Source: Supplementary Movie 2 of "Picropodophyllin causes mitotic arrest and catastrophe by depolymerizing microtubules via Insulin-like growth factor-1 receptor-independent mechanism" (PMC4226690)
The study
The authors investigate how the anticancer compound picropodophyllin (PPP), previously reported to make tumour cells accumulate in the G2/M phase, acts on the cell cycle of human cancer cell lines.

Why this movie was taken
The kinase Plk1, downstream of Aurora A, is needed to build a bipolar spindle, so its activity was followed in living cells. Human U2OS cells stably express a FRET-based probe of Plk1 target phosphorylation. Three panels: DMSO (solvent control, left), PPP (middle) and BI2536 (a Plk1 inhibitor, right). Colours are false colours showing the inverted FRET ratio, the readout of probe phosphorylation, and are not separate markers. No colour scale is visible in the frames supplied; warmer colours probably mean a higher ratio, but this is not stated. One frame every 30 min; drugs or DMSO were added after the second frame. No printed clock or scale bar; drug doses are not given for this movie.

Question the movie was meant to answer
Does the Plk1 probe signal change over time after adding PPP, compared with DMSO or BI2536, and what do the cells do meanwhile?

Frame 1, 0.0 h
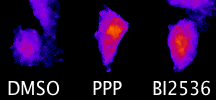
These are human U2OS cancer cells, each carrying a probe that reports the balance between phosphorylation by Plk1 and removal of that phosphate by phosphatases. From other work, Plk1 is low in G1, is switched on in G2 when Aurora A, helped by Bora, phosphorylates its activation loop, and peaks in mitosis, where it matures centrosomes and supports the bipolar spindle. It is then largely destroyed as cells leave mitosis. BI2536 blocks Plk1's ATP site, so it should lower the probe signal and, in cells that still enter mitosis, typically leaves them rounded with monopolar spindles. The open question is whether PPP also lowers Plk1 activity or stops cells in some other way with the kinase still active.

No drug has been added yet. The main cells are spread, with angular or elongated outlines and no mitotic rounding, so they are most likely in interphase. The cells destined for PPP and BI2536 already have a higher ratio, strongest in a central region that is probably the nucleus, while the DMSO cell is lower throughout. If warmer does mean more phosphorylation, those two may be in G2 and the DMSO cell earlier in the cycle. This difference cannot be a drug effect, so each cell is best compared with its own starting level.

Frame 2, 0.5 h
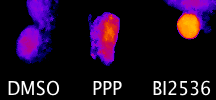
The cell destined for BI2536 has entered mitosis before receiving any drug, since treatment starts only after this frame. Within half an hour it has pulled in its edges and become a compact sphere, as cells do when Cdk1-cyclin B dismantles focal adhesions and RhoA-driven cortical tension rises. Its probe ratio has climbed well above its own starting level and is now nearly even across the cell. That fits Plk1 reaching mitotic activity, with nuclear and cytoplasmic probe probably mixing after the nuclear envelope breaks down, although the envelope itself is not visible. Because a ratio largely cancels thickness, rounding alone should not explain the rise. This supports reading warmer as more phosphorylation, and this cell as having been in late G2.

The cell destined for PPP has changed outline but stays spread, with a similar raised central signal, so it may still be in G2. The DMSO cell is somewhat more compact, yet its ratio remains low, which argues against mitotic entry.

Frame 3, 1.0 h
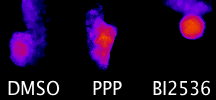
The mitotic cell given BI2536 appears to be losing Plk1 activity while staying in mitosis. Its probe ratio has fallen clearly within at most half an hour of drug, yet it is still one round cell with no elongation or furrow, so Plk1 loss through normal mitotic exit is a less likely cause. With the kinase's ATP site blocked, phosphatases would strip phosphate from the probe faster than it is replaced. The fall is only partial, perhaps because mitotic phosphatases are restrained, other kinases also act on the probe, or inhibition is not yet complete.

The PPP cell shows only a small dip in its central and peripheral ratio while it stays spread. A similar small dip appears in the bystander cells beside the DMSO and BI2536 cells, so it is probably a shared effect of adding medium or of imaging and not a response to PPP; the fall in the BI2536 cell is about four times larger and stands out from it. Early PPP exposure therefore does not look like direct Plk1 inhibition, although the different cycle stages make the comparison imperfect.

The DMSO cell's central region, probably the nucleus, is marginally warmer and better defined. This could be early Plk1 activation in G2, but the change is too small to be sure.

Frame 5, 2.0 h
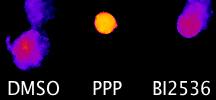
The PPP cell has activated Plk1 further and entered mitosis with the drug present, so this exposure blocked neither step. Order matters here: its central, probably nuclear, ratio rose first while the cell was still spread, and within the next half hour it rounded up with a high, nearly even ratio. That fits late G2, when Plk1 helps switch on Cdk1-cyclin B by activating Cdc25 and promoting the degradation of Wee1, followed by envelope breakdown mixing the probe. If PPP stops this cell, it would have to act later, within mitosis; an arrest cannot be judged yet.

The BI2536 cell's ratio fell further, mostly in the first half hour, then nearly levelled off. The earlier partial fall was therefore an intermediate stage of dephosphorylation. The cell remains rounded and undivided, beside or under a neighbour, consistent with mitosis continuing without much Plk1 activity.

The DMSO cell's central ratio has risen steadily while it stays spread, strengthening the case for gradual Plk1 activation in G2.

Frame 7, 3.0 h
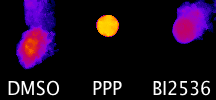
The DMSO cell is moving deeper into G2, with Plk1 activity building first in the nucleus and then around it. The ratio climbs in a well-defined central region, most likely the nucleus, and by the end the surrounding cytoplasm is higher too. Known positive feedback among Plk1, Cdc25 and Cdk1-cyclin B could drive this, with cytoplasmic Plk1 adding to the spread. The cell has narrowed but still has angular edges and a centre-to-edge difference, so mitotic entry is not evident.

The PPP cell has lost its last small protrusion and stayed a smooth, undivided sphere for about an hour, its ratio as high or marginally higher. PPP therefore leaves mitotic Plk1 signalling intact so far, but an hour is close to a normal U2OS mitosis, so arrest remains unproven.

The BI2536 cell keeps its reduced ratio and has now been round for about 2.5 h without a furrow. That delay is longer than usual and fits checkpoint arrest, probably from a monopolar spindle, though no spindle is visible.

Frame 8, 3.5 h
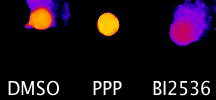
The DMSO control cell has now entered mitosis, completing the sequence begun in G2: probe phosphorylation first rose in the probable nucleus, then spread outward, and within this half hour became high and almost even as the cell rounded up. It pulled its body in toward its neighbour, leaving one short tapered protrusion still attached, as expected when adhesions are dismantled unevenly and the cortex contracts. The even ratio fits envelope breakdown and Cdk1-cyclin B fully engaged with active Plk1, and it confirms the earlier reading of this cell as G2.

It also supplies the missing reference. The PPP cell's ratio is as high as this normal early mitotic level or slightly higher, so PPP has not reduced Plk1 signalling. That cell remains undivided after about 1.5 h; its slightly oval outline shows no furrow, and delay is only becoming plausible.

The BI2536 cell holds its low ratio, still roundish without a furrow after about 3 h.

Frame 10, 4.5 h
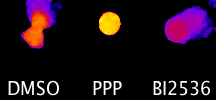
The DMSO control cell has begun to divide, so it has probably passed anaphase onset, although chromosomes are not visible here; the other two cells stay round and undivided. It was still a single sphere with a high ratio at 4.0 h; by 4.5 h it had stretched into two lobes joined by a broad waist, probably a cleavage furrow that has not finished closing. The outer lobe is already angular, suggesting re-adhesion. The ratio dropped moderately across both lobes over the same half hour, as expected when APC/C begins destroying Plk1 and phosphatases regain activity. From other work, remaining Plk1 at the central spindle recruits Ect2 to drive RhoA and the furrow.

This sets a normal rounding-to-division time of roughly 0.5–1.5 h. The PPP cell, round for at least 2.5 h with no furrow and a ratio as high or slightly higher, is therefore now clearly delayed, with Plk1 signalling sustained; a checkpoint block is likely. The BI2536 cell also remains undivided after about 4 h, but at a low ratio, so similar delays accompany opposite Plk1 states.

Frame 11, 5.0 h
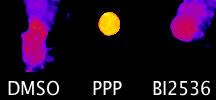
The DMSO control cell has completed mitotic exit far enough to shut down most Plk1 signalling and spread again. The ratio fell through both lobes, somewhat further in the outer one that is spreading away from the neighbour, and the drop is larger than in the previous half hour, as expected when APC/C-Cdh1 continues destroying Plk1 while phosphatases strip the probe. The future daughters have flattened and put out thin, ragged protrusions, so adhesion and Rac-driven edge extension are probably returning as Cdk1 activity falls. The waist is less distinct, most likely because the daughters are spreading against each other; final separation is not visible, and furrow regression cannot be excluded.

The control's ratio is now close to that of the BI2536 cell, yet that cell is still round and undivided after about 4.5 h. Its low probe phosphorylation therefore reflects inhibited Plk1 rather than mitotic exit; Cdk1 probably remains active. The PPP cell, round for at least 3 h, keeps its high ratio without a furrow, which strengthens the case for arrest with Plk1 still active.

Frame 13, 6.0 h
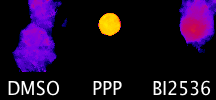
The DMSO control cell has probably reached early G1, with Plk1 signalling near its interphase floor. Most of the remaining fall came in the first half hour and then slowed, leaving the ratio close to its neighbour's, as expected once APC/C-Cdh1 has removed most Plk1. The future daughters flattened into a broad, irregular mass as adhesion returned; the outer daughter runs past the edge of the imaged area and no clear boundary separates the two, so completed abscission remains unproven.

The control now sits below the BI2536 cell, so that cell's residual phosphorylation exceeds the post-mitotic level. Incomplete inhibition, other kinases or restrained phosphatases could explain this. After about 5.5 h without a furrow, its outline has become less spherical, with a small corner at its free edge. This may be early re-adhesion during mitotic slippage, but the overlapping neighbour could also be deforming it.

The PPP cell, round for at least 4 h, keeps its high, even ratio, so Plk1 substrate phosphorylation persists through a strongly prolonged mitosis.

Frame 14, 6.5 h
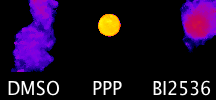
The DMSO daughters have settled at a low Plk1 signal while their edges keep remodelling. Their ratio barely changes over this half hour, so most of the post-mitotic dephosphorylation is finished, consistent with early G1, when APC/C-Cdh1 keeps Plk1 scarce. Protrusions have shifted and a deeper notch now separates two lobes on one side. This could be the daughters moving apart or ordinary edge retraction; no boundary crosses the cell mass, so abscission is still unproven.

The BI2536 cell again has a smooth, rounded outline beside its spreading neighbour, at about the same intermediate ratio. The corner noted at 6.0 h was therefore more likely deformation by, or overlap with, that neighbour than early slippage. After about 6 h without a furrow, mitotic arrest remains the better reading.

The PPP cell is unchanged: round for at least 4.5 h, with a high, even ratio. Probe phosphorylation shows no decay as the delay lengthens, so neither Plk1 inhibition nor mitotic exit is evident.

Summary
Plk1 phosphorylates the probe and phosphatases reverse this, so the inverted ratio tracks the balance between them; with this kind of probe it is low in G1 and S and rises through G2 to mitosis (PMC7564076). The DMSO cell shows the normal cycle. Its ratio rose in the probable nucleus and then the cytoplasm (1.0–3.0 h), became high and even as the cell rounded (3.5 h), fell as it divided (4.5 h), and reached a low level in the respread daughters (5.0–6.5 h). This fits Plk1 activation in G2, a mitotic peak, and loss of Plk1 through APC/C and phosphatases, although abscission was not resolved and the outer daughter ran out of view. The PPP cell had a raised central ratio before treatment. It rounded by 2.0 h with the drug present, then stayed round and undivided for at least 4.5 h with a high ratio. The BI2536 cell rounded at 0.5 h, before treatment. Its ratio fell by 1.0 h and further by 2.0 h, but it stayed roundish without a furrow to 6.5 h, partly obscured by a neighbour.

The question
PPP itself did not visibly lower the probe signal. A small dip at 1.0 h also appeared in bystander cells of the other panels. The later rise came with mitotic entry, as in the control and in the BI2536 cell before its drug, and the signal then stayed slightly above the control's mitotic level (3.5–6.5 h). The control's signal rose and fell with division (3.5–6.5 h), whereas BI2536 lowered it strongly within half an hour (1.0 h). Both drug-treated cells failed to divide, so PPP appears to prolong mitosis without inhibiting Plk1. The movie answers this clearly for these cells but only partly in general. It follows one main cell per condition, at different starting stages, with no colour scale, and it shows neither the spindle nor the cells' eventual fate.

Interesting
First, the PPP cell's ratio showed no decay and slightly exceeded the control's peak. The excess was already present when it first rounded and grew a little over the next hours, so cell-to-cell difference and a slow climb to a plateau may both contribute; the probe could also be near saturation. Confidence is moderate for persistence and low for the cause of the excess. Add BI2536 during PPP arrest, and measure Plk1 and cyclin B1.

Second, similar delays accompanied opposite Plk1 states. BI2536 probably disrupts spindle poles. In the study's companion movies, a PPP-treated cell entered mitosis without forming a bipolar spindle, and PPP added in metaphase dispersed the tubulin-labelled spindle within about 20 min, as nocodazole did, while the spindles with STLC or DMSO persisted. PPP, related to the tubulin binder podophyllotoxin, therefore probably disturbs microtubules, and both drugs could hold the checkpoint on. Confidence is high for the contrast, moderate for a microtubule effect and low for its direct target. Image Mad2, test tubulin polymerization in vitro, and test whether an Mps1 inhibitor releases each arrest.

Third, the BI2536 cell kept a ratio above the post-mitotic control. Incomplete inhibition, other kinases or restrained phosphatases could explain this; its overlapping neighbour had a lower ratio, so overlap should dilute the signal and not raise it. Confidence is moderate. Use isolated cells, a non-phosphorylatable probe and a BI2536 dose series.

